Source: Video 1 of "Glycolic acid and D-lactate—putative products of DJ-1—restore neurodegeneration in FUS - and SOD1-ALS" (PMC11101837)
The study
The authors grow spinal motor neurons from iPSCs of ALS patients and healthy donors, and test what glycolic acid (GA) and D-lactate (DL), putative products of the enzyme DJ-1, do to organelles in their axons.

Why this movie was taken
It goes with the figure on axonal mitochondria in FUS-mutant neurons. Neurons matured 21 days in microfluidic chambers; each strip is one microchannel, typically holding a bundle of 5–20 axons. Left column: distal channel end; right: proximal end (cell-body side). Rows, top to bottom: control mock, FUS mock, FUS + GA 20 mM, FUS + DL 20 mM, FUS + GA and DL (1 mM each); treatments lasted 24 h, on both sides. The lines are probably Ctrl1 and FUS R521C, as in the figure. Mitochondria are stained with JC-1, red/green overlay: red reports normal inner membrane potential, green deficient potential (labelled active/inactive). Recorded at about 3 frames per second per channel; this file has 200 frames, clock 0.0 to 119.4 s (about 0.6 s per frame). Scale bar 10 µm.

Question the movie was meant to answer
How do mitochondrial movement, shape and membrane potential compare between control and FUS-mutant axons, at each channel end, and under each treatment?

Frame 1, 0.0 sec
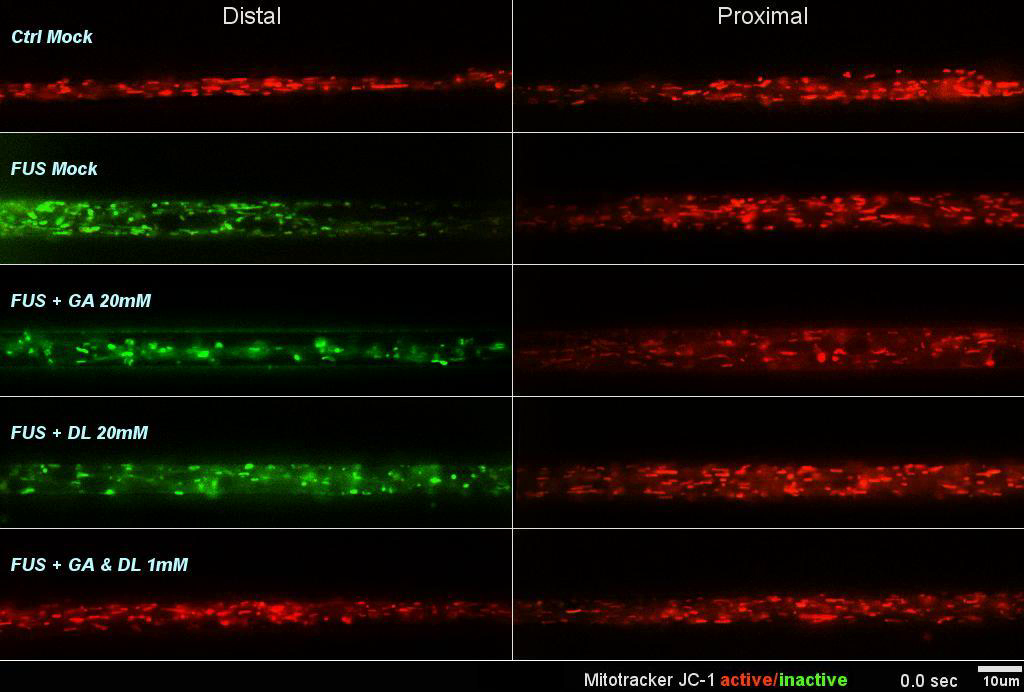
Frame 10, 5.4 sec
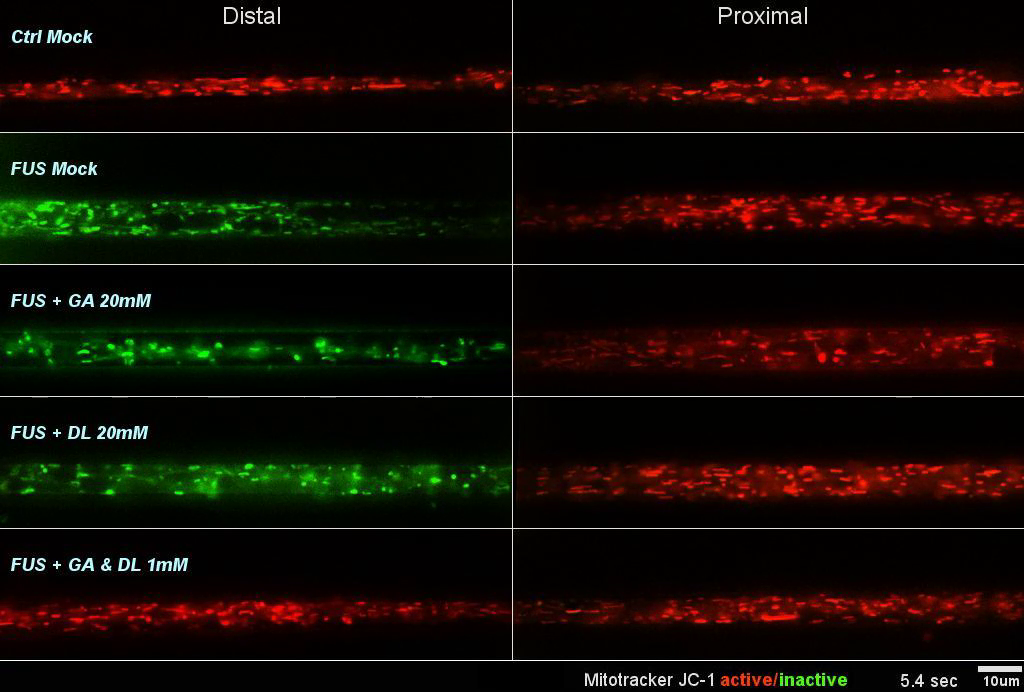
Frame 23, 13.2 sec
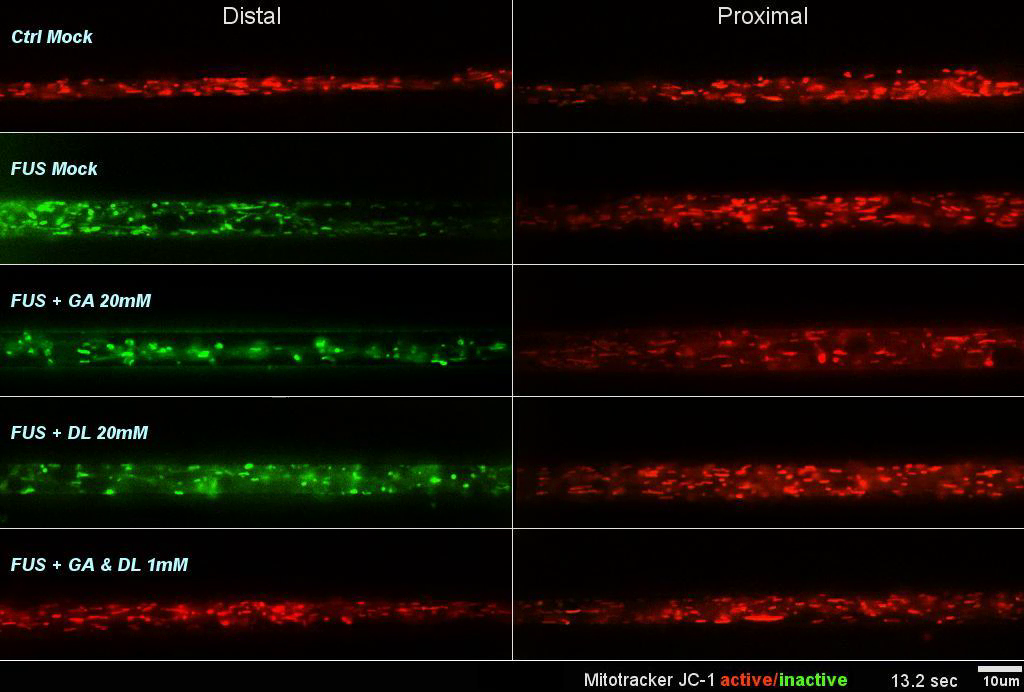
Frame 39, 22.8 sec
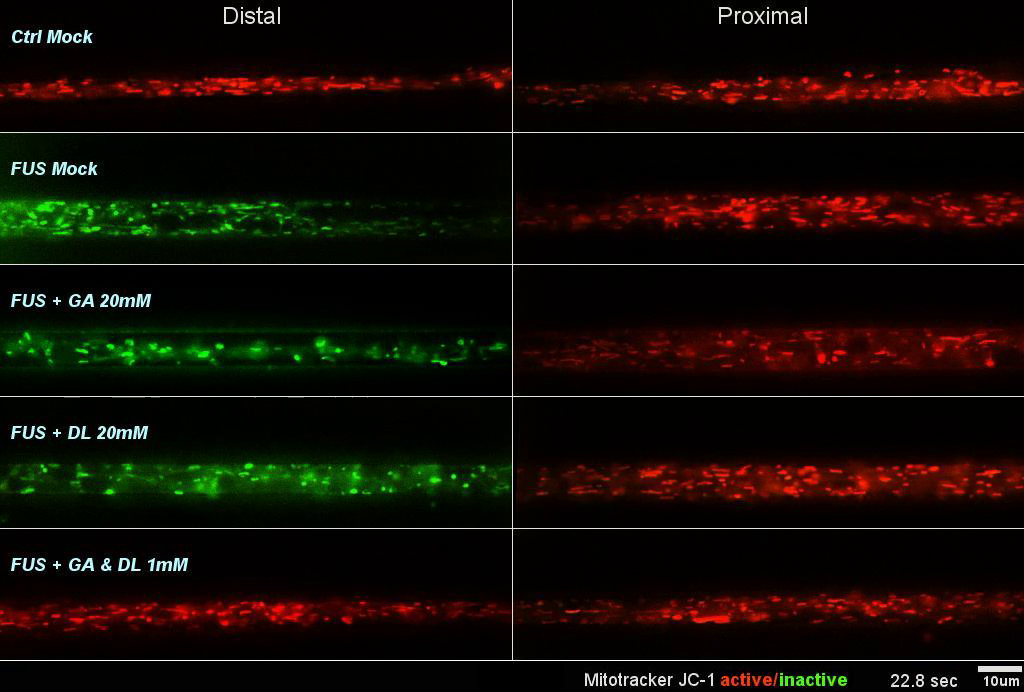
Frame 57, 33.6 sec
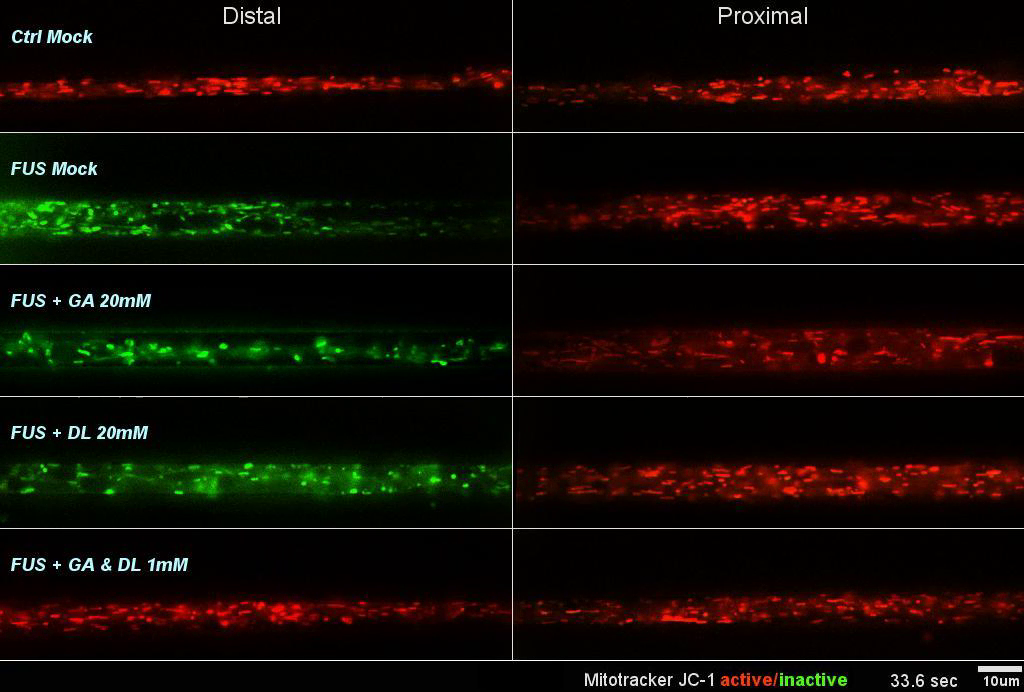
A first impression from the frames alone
Polarised mitochondria keep leaving the proximal end distally, but the distal end shows neither polarised arrivals nor traffic: delivery without a visible destination. Seen: proximal FUS mock and GA axons repeatedly send polarised mitochondria distally (for example in FUS mock from 54 to 114 s, and the GA mover from 73 to 97 s). Over the same two minutes, no aggregate-positive mitochondrion is recognisable among the depolarised organelles at the distal end, and none runs. Established: supply without return must end in accumulation, turnover or reversal. Inference: the unseen mid-channel should contain a boundary where mitochondria stop and lose potential. Whether they stop first or depolarise first would give the order of failure. The boundary could be sharp, moving, or at a different place in each axon.

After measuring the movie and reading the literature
Mitochondrial traffic continues although distal axon ends stall
In FUS-mutant nerve-fibre bundles, mitochondria near the cell bodies keep moving while those at the far end stand nearly still, but the seeming one-way outflow is not a consistent feature: a healthy bundle in the same movie shows it too, and bundles in other movies show two-way or inward traffic.

What cannot be tested comes first: the middle of the channel was not filmed, single axons are not resolved, and each condition is one bundle watched for two minutes. A boundary where mitochondria stop or lose potential therefore cannot be seen here.

The contrast between the ends is real. In 3 of 3 arrested distal windows (FUS mock, GA, DL) no mitochondrion was detected running 10 um, while the same detector found runners in distal control and in GA plus DL. Planted movers of half or full mitochondrial brightness were recovered in 59 of 72 trials, very faint ones in 1 of 36. Some slow drift remains, and no red organelle moved separately.

Proximally, FUS mock does send mitochondria almost purely outward, about 3 against 0.4 crossings, and GA and DL are net outward too (3.3 against 2.5; 2.8 against 1.6). These three count for the first reader. But control mock in the same movie, with a live distal end, is also outward, 2.3 against 0.6.

Other movies do not repeat it. In 4 of 4 further bundles with arrested distal mitochondria, proximal flux was inward (FUS 0.6 against 1.3; FUS with riluzole 0.07 against 2.2) or near balance after distal poisons in controls (8.5 against 9.9; 5.1 against 5.9). Merged tracks for oligomycin lean slightly outward instead (15 against 12). At the loosest threshold the riluzole and CCCP distal windows show some weak motion, so 'arrested' there means no motion of at least half normal contrast. The inward bundles are P525L and the outward ones R521C, so a line difference remains possible; without a valid null I claim only that outward flow is not a consistent companion of distal arrest.

Inward movers beside an arrested end presumably reversed or restarted in the channel, or belong to shorter axons (inference). That would be ordinary: in healthy mouse neurons most mitochondria leaving the soma stop, reverse or fuse on the way. A red-to-green gradient in the distal FUS window follows dimness and appears with drug-treated controls too.

The source reports distal-only loss with normal proximal traffic, in all four FUS lines for motility, and shows the same with distal poisons. The nearest earlier paper already had it, absent at day 9, and the group had scored antero/retrograde ratios in this assay. What is left is an untested idea about mid-channel, worth imaging but not evidenced by this movie.

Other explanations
1. A sharp or moving mid-channel boundary where polarised travellers stop or depolarise. For: the ends differ, so the state must change somewhere in about 900 um, and 3 of 3 arrested bundles in this movie are net outward. Against: 0 of 4 mitochondrial bundles elsewhere repeat that; mid-channel is never filmed. The R/G ratio rises toward the soma side of the distal FUS window (0.19 to 0.45) but also in distal oligomycin and CCCP, and ratios rise where signal is dim even in control proximal (0.11 to 0.20), so it is confounded. About 0.15.
2. Different axons at the two ends. For: authors say organelles cannot be assigned to axons. Against: they say all axons have crossed by day 21. About 0.1 as sole explanation.
3. Distal traffic hidden by detection or display. Against: injected movers recovered in all 7 arrested distal mitochondrial windows, and V11 uses another dye. Faint movers (1/36 found) or red ones removed by display scaling remain possible. About 0.07.
4. Distal arrest itself causes outward-only proximal flux. Against: control has the same bias, and 4 of 4 other bundles lack it. Below 0.1.
These overlap and need not sum to 1.

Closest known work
Nearest: PMC5780468 (Naumann 2018, opened by passages): same chambers and R521C line; distal arrest and JC-1 loss at day 21, proximal normal, motility defect absent at day 9, later dying-back. Same observation; no mid-channel data in the passages read.
PMC6233479 (Pal 2018, opened by passages): same assay; computes the antero/retrograde track ratio per movie at both ends; proximal FUS clusters with healthy controls. I did not see the ratio's value itself.
PMC4865487 (opened in part): whole-axon tracking in mouse hippocampal neurons; most mitochondria leaving the soma stop, reverse or fuse en route, and those leaving the end stop mid-axon. Same 'delivery without visible destination' in normal axons; no FUS, and no potential in the parts read.
PMC12328293 (opened by passages): FUS H517D at 500 um; retrograde share large in control and mutant.
PMC5636840 (opened by passages): FUS-ALS transport defects and HDAC6; no boundary in the passages read.
Left as new: only the untested mid-channel boundary, and the small directional counts here.

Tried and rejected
Frame-shuffled null for the flux detector: unsuitable, more chance lines than real data. Red residual in distal green windows as hidden polarised organelles: no independent red track. R/G gradient as the edge of a boundary: confounded by dimness, shared with drug-treated controls. Merged track counts: support only, since merging splits and joins tracks; they exaggerate the FUS mock bias relative to control. Extrapolating net flux to a day to show implausibility: dropped, because counts are inflated by duplicates and fate outside the window is unknown.

